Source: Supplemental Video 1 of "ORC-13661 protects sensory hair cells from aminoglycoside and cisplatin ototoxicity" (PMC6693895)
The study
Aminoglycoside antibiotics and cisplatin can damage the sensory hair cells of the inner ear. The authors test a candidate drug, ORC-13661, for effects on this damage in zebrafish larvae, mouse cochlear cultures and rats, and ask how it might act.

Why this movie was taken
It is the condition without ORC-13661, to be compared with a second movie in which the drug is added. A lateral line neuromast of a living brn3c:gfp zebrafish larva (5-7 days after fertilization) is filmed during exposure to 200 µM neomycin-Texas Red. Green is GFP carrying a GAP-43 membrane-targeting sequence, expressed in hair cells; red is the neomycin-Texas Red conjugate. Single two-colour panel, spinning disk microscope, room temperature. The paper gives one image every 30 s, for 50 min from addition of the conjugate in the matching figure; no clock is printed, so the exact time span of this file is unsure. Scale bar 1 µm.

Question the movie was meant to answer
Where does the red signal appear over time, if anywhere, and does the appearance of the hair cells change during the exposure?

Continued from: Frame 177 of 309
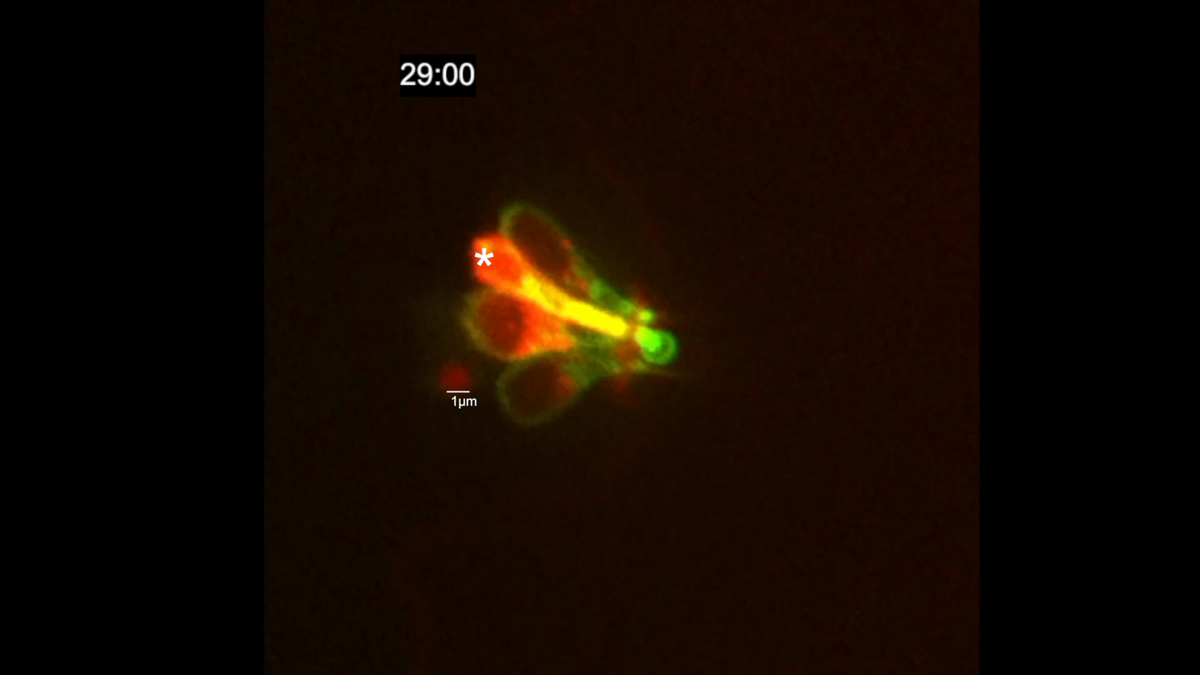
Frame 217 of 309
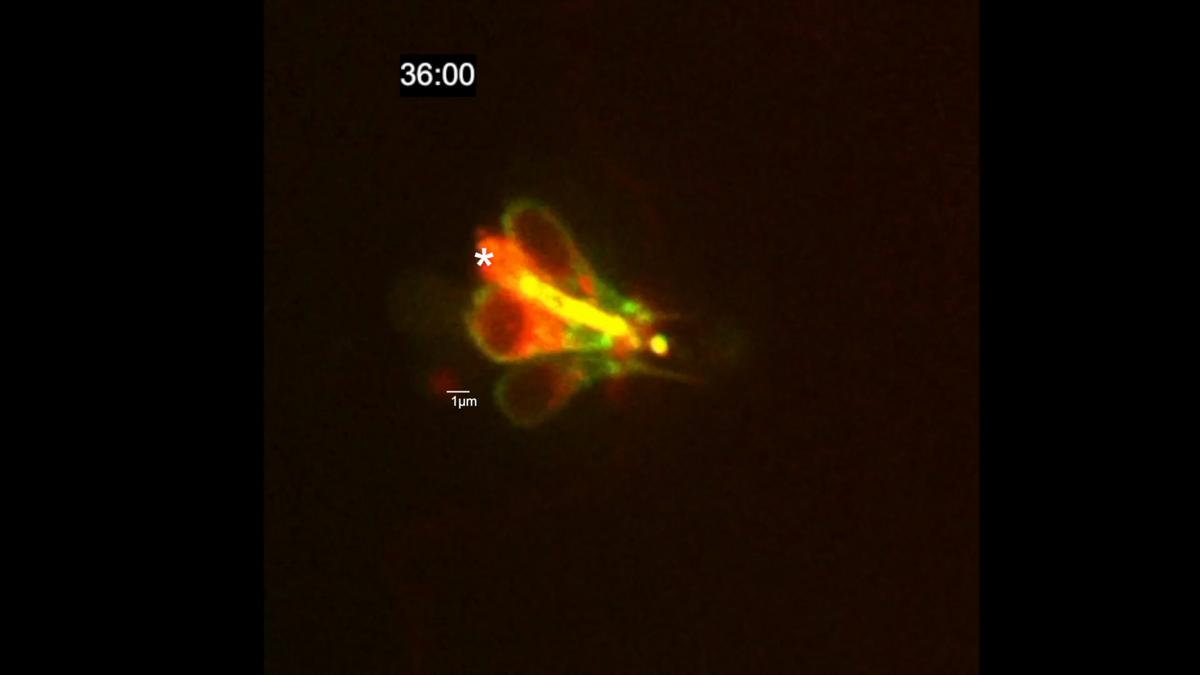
The asterisked hair cell has probably shed its apical bleb. The GFP-lined shell persists from 29:00 to 33:30, but by 34:30 it is gone and a faint, rounded GFP haze lies farther out in the water, fainter and farther still at 36:00. Pinching off with drift out of focus fits best; bursting is possible, but the release was not seen. The cell body keeps its dense neomycin, so any opening probably resealed or the bleb had separated, unless the drug is bound.

By 36:00 the remaining knob is compact and neomycin-rich, after being drug-poor. Drug may have moved in from the neck or bound newly exposed sites from the water; a focus shift may contribute. The cell's base is also narrower and more ragged, suggesting renewed shrinkage.

The neighbour keeps its rounded shape, drug-rich cap and comparatively drug-poor nuclear region, so a substantial load has not yet caused its collapse. The upper outer cell has a clearer small patch in its neck, consistent with slow loading.

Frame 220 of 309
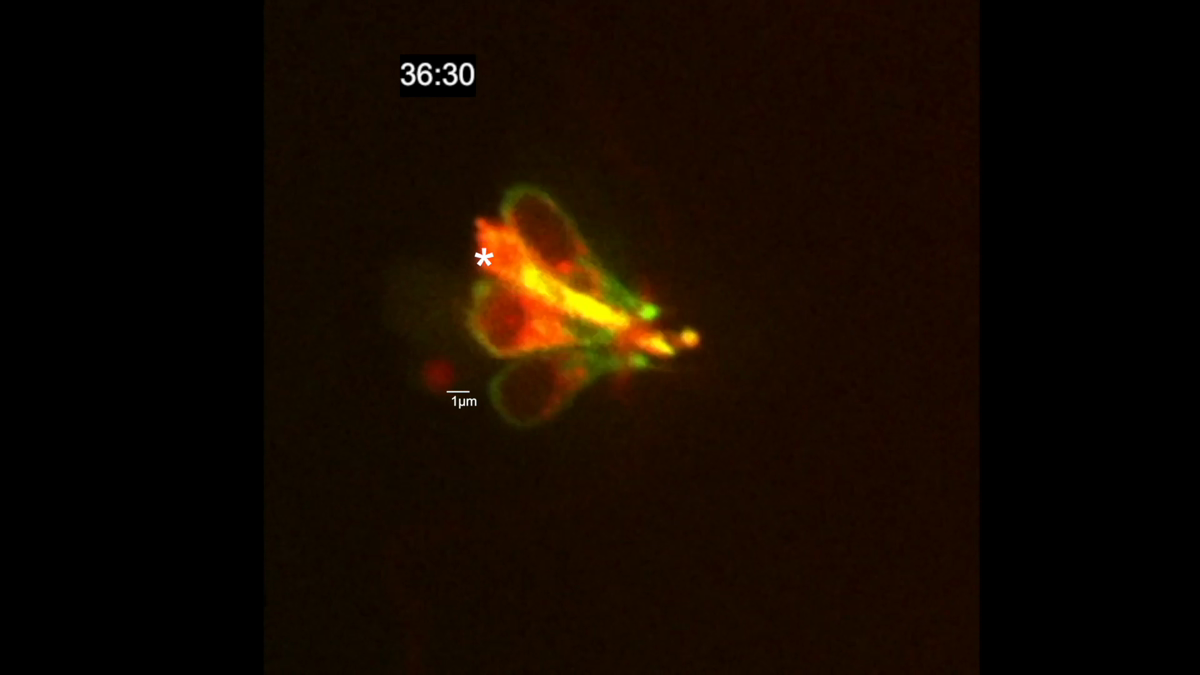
The asterisked hair cell is probably pushing drug-loaded apical material out into the water. In one 30 s step, a neomycin-rich, GFP-containing wedge appears beyond the end of its neck, and the compact knob now sits farther out, near the wedge's tip and barely connected to it. This fits cytoplasm squeezed outward as the cell contracts, with the knob a second bleb or fragment beginning to separate. The knob also has less GFP relative to drug, and the haze from the earlier bleb is no longer visible.

The optical plane has changed too: the outer cells' bundles look more compact, the lower kinocilium has nearly vanished, and the round neomycin-rich body near the neighbour's base is sharper. Some of the wedge may therefore be the distorted bundle coming into view, and separation of the knob is not shown.

The asterisked cell still holds dense drug, so it has not lysed. The neighbour keeps its shape and drug-poor nuclear region. The upper outer cell shows a rounded, drug-poor space in its neck beside its drug patch, possibly a vacuole or just the new plane.

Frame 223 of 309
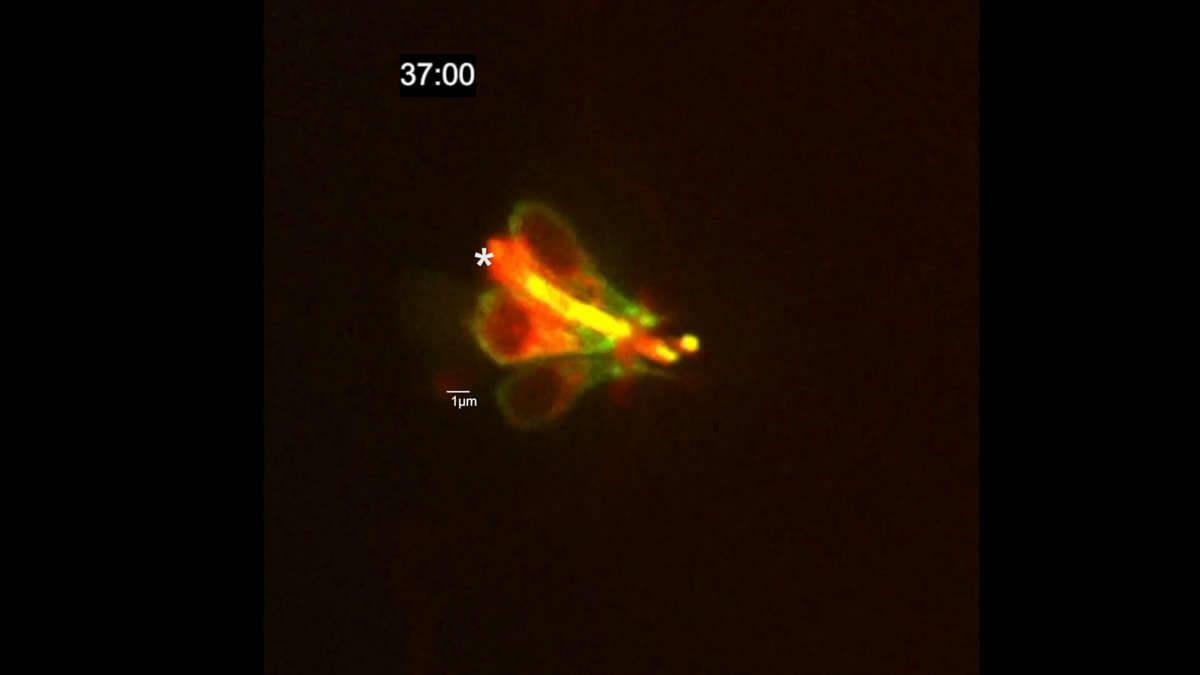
The asterisked hair cell keeps its drug-loaded apical outgrowth, so the wedge and knob are probably real cell material rather than something one focal plane happened to catch. Both persist at 37:00 although the tissue has moved again: the upper cells, which had shifted at 36:30, are back near their 36:00 positions. The asterisked cell's basal end also lies close to where it was at 36:00, so its apparent shortening since 36:30 cannot be counted as new contraction. The round neomycin-rich body has almost faded.

The knob now shows stronger membrane-GFP alongside its drug, so its lower GFP share at 36:30 was probably a matter of plane, not membrane loss. A membrane-bound bleb or fragment fits, still close to the wedge's tip but not shown to be released. The neck still holds dense drug overlapping GFP, perhaps membranes packed together as the cell shrinks, and gives no sign of lysis.

The neighbour retains its drug-poor nuclear region. The upper outer cell's neck patch and rounded space are less distinct, which weakens the vacuole idea.

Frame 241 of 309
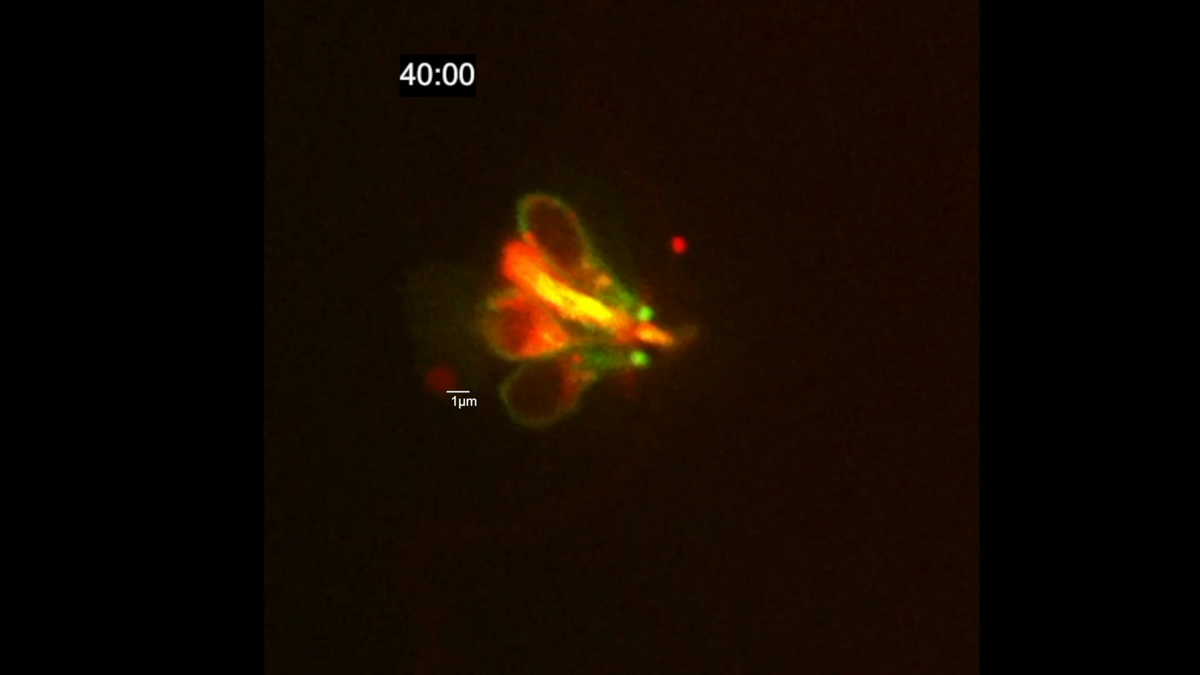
The asterisked hair cell is contracting again. Between 37:00 and 39:30, while the plane is nearly steady and the bases of the neighbour and both outer cells hold their positions, its basal end retracts by roughly three quarters of a micrometre toward the apex. The body still holds dense drug, so it loses volume or is pulled inward without lysing. Water loss, cytoskeletal contraction or squeezing by surrounding cells could each do this.

Over the same minutes its apical knob dims in membrane-GFP faster than in neomycin while barely changing position beside the wedge. Membrane breakdown with drug bound to what remains would fit, as would the knob slowly tilting out of focus. Its reduction to a faint haze at 40:00 coincides with another plane change, in which the outer cells' bundles turn compact and the round body near the neighbour sharpens, so release is not shown.

A compact neomycin-rich particle without clear GFP appears near the flanking skin by 39:30; it could be debris or drug aggregate, and no link to this cell is visible. The neighbour keeps its shape and drug-poor nuclear region until 39:30; the apparent filling and rougher base at 40:00 need confirmation in a steady plane.

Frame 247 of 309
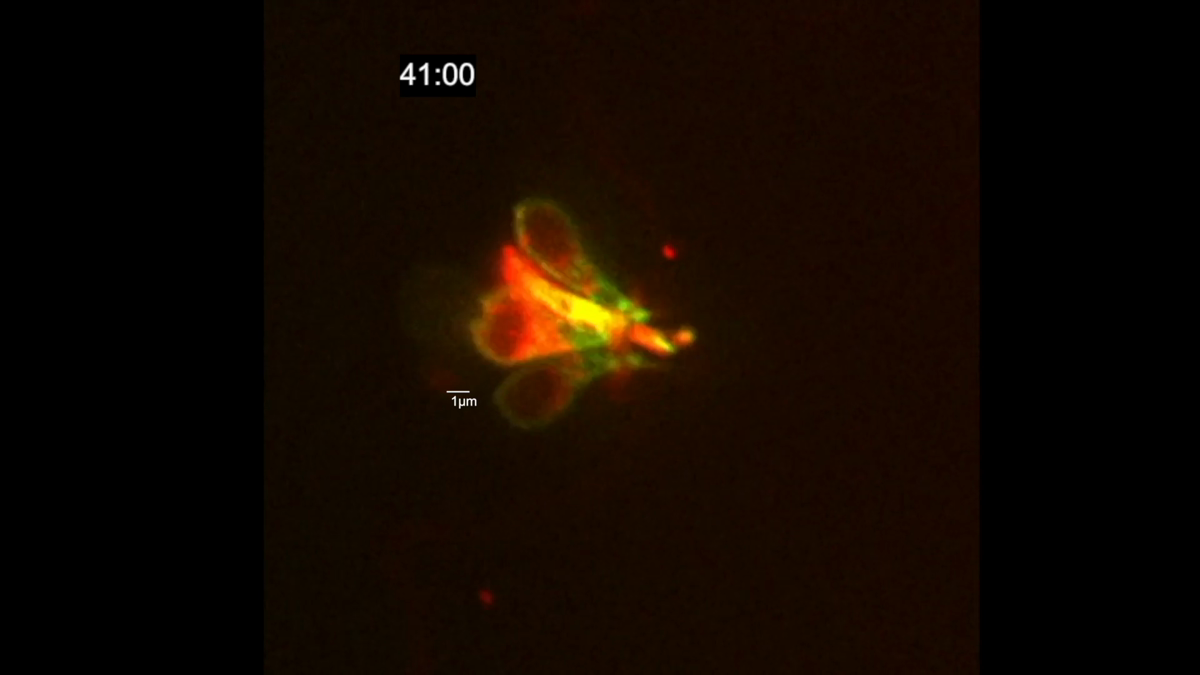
The asterisked hair cell still has its apical fragment close beside it, so the haze at 40:00 and 40:30 did not mark its release. When the earlier plane returns at 41:00, the knob is again compact, rich in neomycin and carrying membrane-GFP next to the wedge's tip. This favours tilting out of focus over membrane breakdown as the reason its GFP dimmed. The fragment is probably still membrane-bound, attached or trapped, and the dense drug in the cell body still gives no sign of lysis. Its narrow, pointed basal end lies where it was at 39:30 in the same plane, so the recent contraction has been kept and has paused.

The neighbour's nuclear region is drug-poor again at 40:30 and 41:00, so the apparent filling at 40:00 is not confirmed. Its conjugate cap is broad and strong toward the neck, consistent with continued loading of the cytoplasm or its organelles without the flooding its partner showed. The outer cells remain lightly loaded and keep their shape, so visible damage still tracks the heaviest load.

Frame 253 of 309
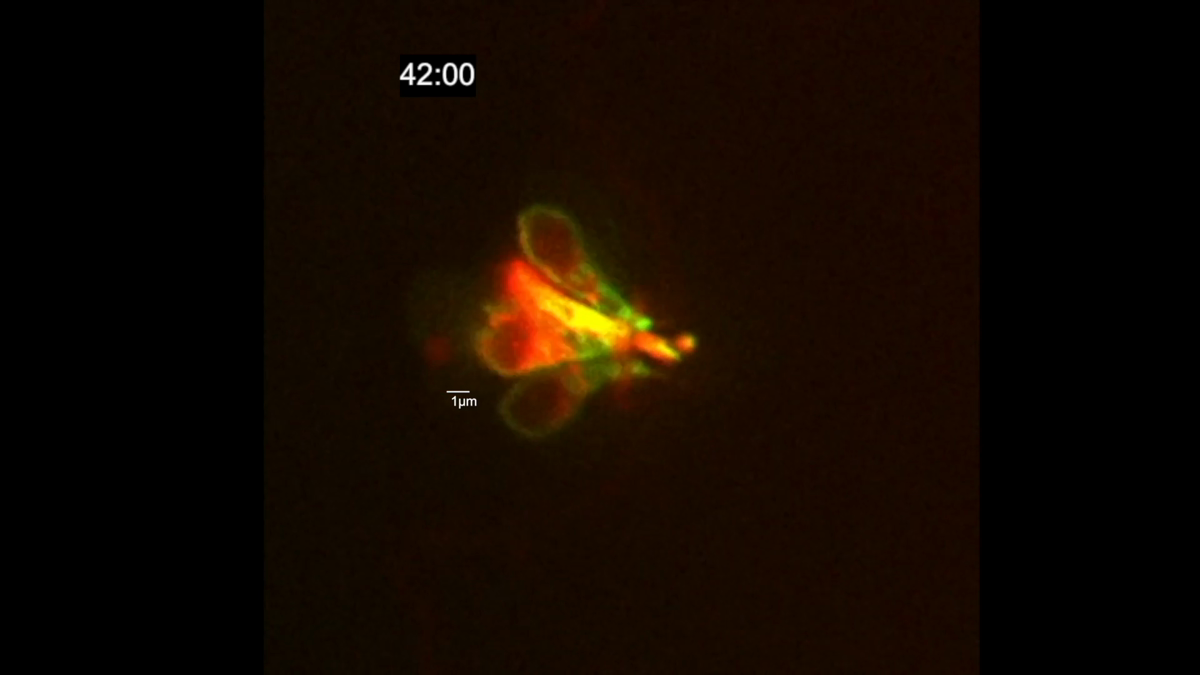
The asterisked hair cell's neighbour is probably starting to deform at its base after its long, slower neomycin loading. By 41:30 its membrane-GFP outline has an irregular corner on the side facing the asterisked cell, while its nuclear region is still clearly drug-poor. By 42:00 this margin is rougher and includes a small drug-containing bump. Weakening cortical support or early volume loss could produce this, as could pressure from the shrunken cell alongside. The basal roughness I left unconfirmed at 40:00 therefore now looks more likely to be real.

The extra neomycin over its nuclear region at 42:00 is less certain, because the round drug-rich body near its base sharpens at the same time, indicating another plane change. The asterisked cell's base has meanwhile moved about half a micrometre nearer the apex since 41:00, more than the bases of the other cells. Its slow contraction has probably resumed, though the plane change may add to the shift.

The asterisked cell's apical knob and wedge persist and its body still holds dense drug, so there is no sign of release or lysis. The outer cells keep smooth outlines and light loads.

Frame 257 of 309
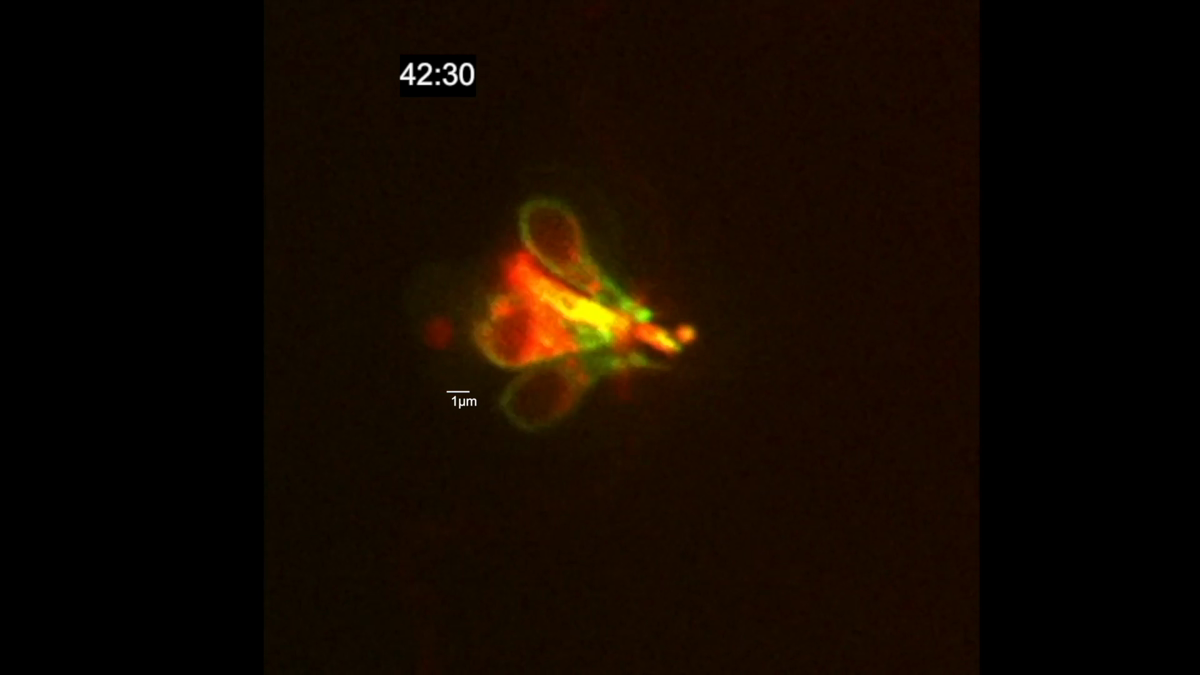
The asterisked cell's neighbour is probably bulging at its base, because the irregular margin seen at 42:00 persists and is now a clearer, rounded, neomycin-containing lobe with membrane-GFP along its edge, on the side facing the asterisked cell. A lobe with cytoplasm-like drug content fits a basal bleb, where membrane lifts from a weakened cortex, better than simple shrinkage. Neomycin-filled organelles gathering beneath the membrane could look similar. The sharper round body nearby and a reappearing fine process, probably the lower outer cell's kinocilium, show that the plane has moved slightly, so growth of the lobe is less certain than its presence.

The neighbour's probable nucleus is still drug-poorer than its cap, so it is deforming without the nuclear flooding that preceded the asterisked cell's contraction. Flooding may therefore not be required for damage to begin. The asterisked cell holds its dense drug, wedge and knob essentially unchanged, and the lightly loaded outer cells remain smooth.

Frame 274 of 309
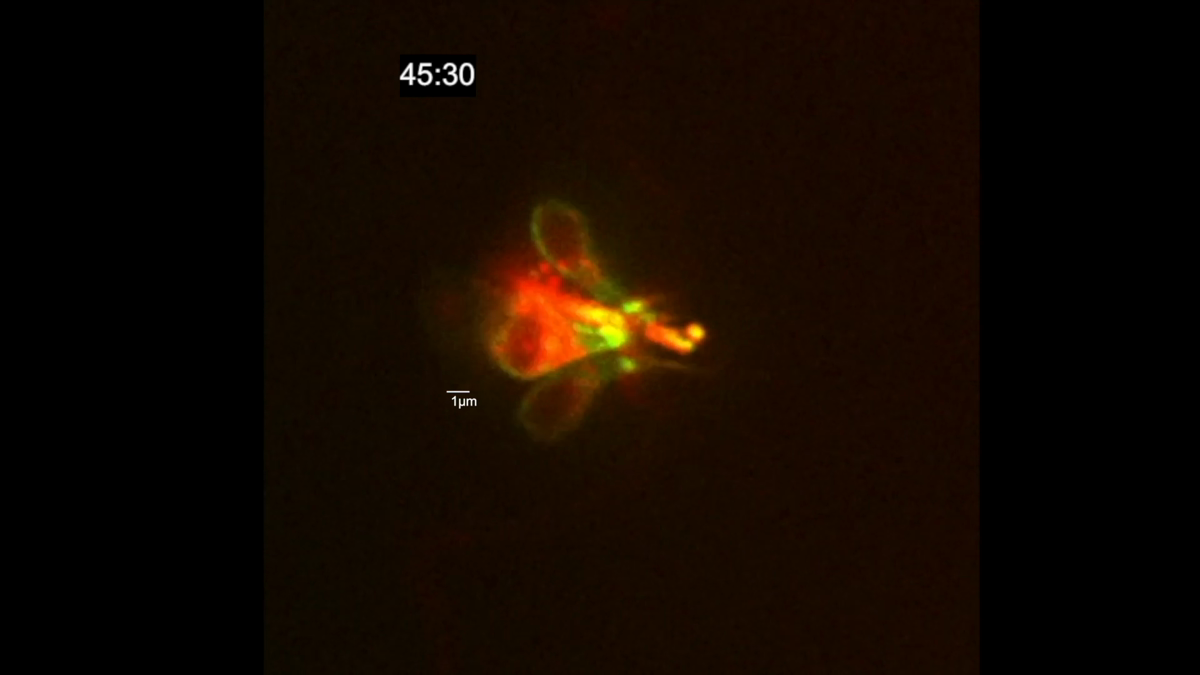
The asterisked hair cell's base is probably breaking up after more than 20 minutes of heavy neomycin load. Its outline holds until about 43:30, blurs by 44:30, and by 45:00 to 45:30 the margin facing the upper outer cell has become a cluster of small, rounded, neomycin-rich bodies in a diffuse haze. These bodies lack clear membrane-GFP, so they could be cell fragments, drug-filled organelles, or remnants engulfed by supporting cells, which are unlabelled here. The haze suggests that some drug is escaping. The plane drifts steadily, as the reappearing kinocilium shows, but drift alone would not readily make only this cell granular. A dark gap now separates the neck from the apical wedge and knob, which still carry drug and GFP, so they may be detaching while staying trapped nearby.

The neighbour's apical neck now changes as well. From about 43:30 a compact, GFP-dense body with less drug than the cap builds there, and it is among the brightest membrane signals by 45:00. This resembles the rod that formed in the asterisked neck as that cell shrank, so membranes may be packing together here too, unless the drift has only brought this part of the apex into view. Its basal lobe has blended into the drug-rich mass, so its growth as a bleb is not confirmed. Its nuclear region remains comparatively drug-poor, while the outer cells stay lightly loaded and unfragmented.

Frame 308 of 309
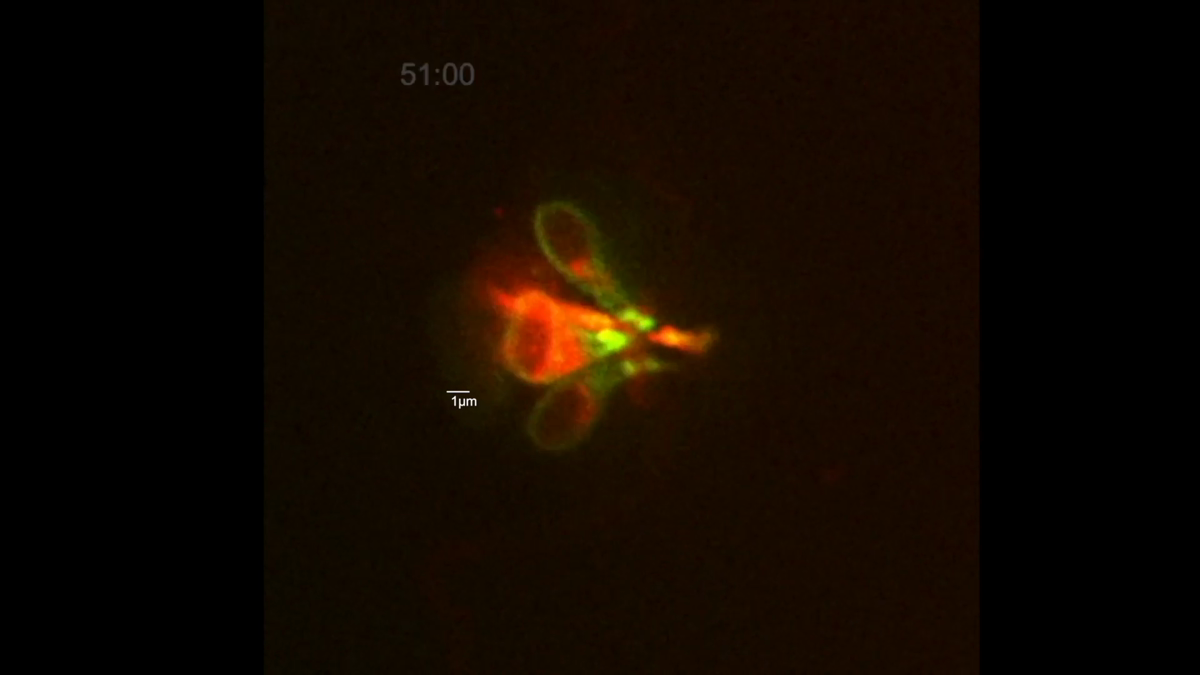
The asterisked hair cell has probably collapsed to a narrow, neomycin-dense remnant rather than breaking apart completely. The small bodies beside its base merge or fade between 46:30 and 49:00, and by 50:00 a thin, drug-filled tail extends basally from its dense neck and persists at 51:00. A retraction strand or a remnant pressed between neighbours would fit, so I overstated wholesale fragmentation. The surrounding haze shrinks, perhaps through drug dispersal or a focal change. Retained drug may now be largely bound, so it no longer tells us whether the membrane is intact. Its neck has lost much of its membrane-GFP while keeping the drug. The apical wedge remains beyond a dark gap, while the knob fades by 50:00; similar fading reversed earlier, so release is unproven.

The neighbour keeps a drug-poor nuclear region within heavily loaded cytoplasm, without the asterisked cell's nuclear flooding. The GFP-dense body in its apical neck persists through several changes of plane, so a passing focal effect is less likely and its apical membranes have probably reorganised. Both outer cells now show clearer supranuclear neomycin patches yet keep smooth membranes. Across this neuromast, uptake occurs in hair cells at very different rates, and the clearest damage follows the most abrupt, extensive loading.

